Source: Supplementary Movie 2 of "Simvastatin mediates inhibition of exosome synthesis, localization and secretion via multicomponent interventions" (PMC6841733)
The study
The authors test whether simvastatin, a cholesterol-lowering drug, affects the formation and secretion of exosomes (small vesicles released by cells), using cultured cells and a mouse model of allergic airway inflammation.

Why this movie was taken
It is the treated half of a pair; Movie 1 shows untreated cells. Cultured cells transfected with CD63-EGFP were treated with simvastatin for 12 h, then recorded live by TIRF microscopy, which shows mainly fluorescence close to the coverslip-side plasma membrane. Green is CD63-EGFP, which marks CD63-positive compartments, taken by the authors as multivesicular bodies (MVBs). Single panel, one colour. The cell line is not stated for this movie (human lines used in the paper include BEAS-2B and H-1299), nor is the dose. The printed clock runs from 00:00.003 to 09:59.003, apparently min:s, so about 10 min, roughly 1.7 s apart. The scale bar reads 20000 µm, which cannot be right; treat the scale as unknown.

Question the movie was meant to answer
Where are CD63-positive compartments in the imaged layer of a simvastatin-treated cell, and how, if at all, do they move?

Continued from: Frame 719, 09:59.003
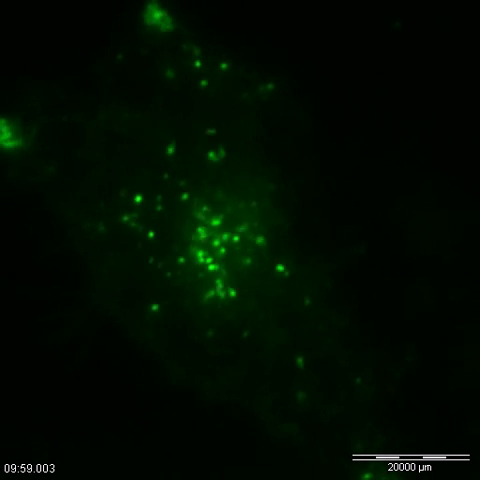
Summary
The treated cell moves CD63-positive late endosomes, lysosomes or MVBs between a crowded centre and a sparse periphery. In other cells, dynein carries such organelles inward and kinesins outward along microtubules, and their motion is stop-and-go and bidirectional [PMC9845747]; motors and tethers are inferred here. From the first seconds, individual compartments made runs lasting seconds, inward, outward or along the flank, then held for tens of seconds while neighbours behaved differently. Some reversed (near 0:50, 8:57 and 9:11). Some holds lasted minutes, and a compartment above the centre kept its place for all ten.

The central group dimmed by 1:09, formed a tight cluster by 2:29, loosened by 3:27, refilled by 4:04, dimmed by 4:34 and spread into an array by 5:29. It clustered near 6:05, was faint from about 7:00 to 7:50 and was again crowded at 9:59. Depth changes probably contributed throughout; the dip after 6:45 also blurred flank compartments and neighbours, so focus probably shifted. Compartments often touched, then separated, as after 6:05. Many disappeared, but no spreading burst was resolved in this cell. That does not exclude release: CD63-pHluorin lingers as a spot for about 107 s on average after fusion in HeLa cells [PMC5839777].

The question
The movie answers this partly. Location is clear at the level of the imaged layer: CD63-positive compartments concentrate centrally, with a changing scatter along the flanks and near the edges (0:00, 2:29, 4:34, 8:07, 9:59). Movement is also clear. Individual compartments run, creep, hold and sometimes reverse without the whole cell sliding (0:25–0:33, 3:20–3:27, 8:24–9:14). Exact paths and speeds are less certain, because intervals of about 1.7 s allow mistaken identity, depth changes mimic arrival and loss, and the scale is unusable. The movie shows neither that the compartments are MVBs nor that they secrete.

The untreated cell of Movie 1 also concentrates compartments centrally and shows the same mixture of holding and runs. Displacements of nearly a spot's width or more between frames make up about 4% of tracked steps here and 5% there. With one cell each, this shows no obvious loss of motility but cannot measure a simvastatin effect.

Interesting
First, one place above the centre is occupied throughout: a compartment stays within about two of its own widths for ten minutes while others pass. Sites near the upper and lower edges are also occupied for minutes. These could be tethered organelles at membrane-contact or docking sites, or microtubule ends. Confidence is high that the place is kept, moderate that it is one organelle, low on cause. Labelled microtubules, ER and Rab27, with photoactivation of single compartments, would test this.

Second, the central group repeatedly thins and refills. Compartments may rise and sink together, perhaps with cytoskeletal activity. Confidence is moderate for the changes, low for a biological rhythm, since focus probably shifted in at least the dip near 7:00. Autofocus, a fixed membrane marker and paired TIRF and widefield imaging would separate these.

Third, touching compartments often separate (after 6:05 and 8:24), suggesting reversible tethering or brief content exchange rather than full fusion. Confidence is moderate for separation, low for mechanism. Faster super-resolution imaging with two differently loaded luminal dyes would reveal exchange; depleting HOPS would test tethering.

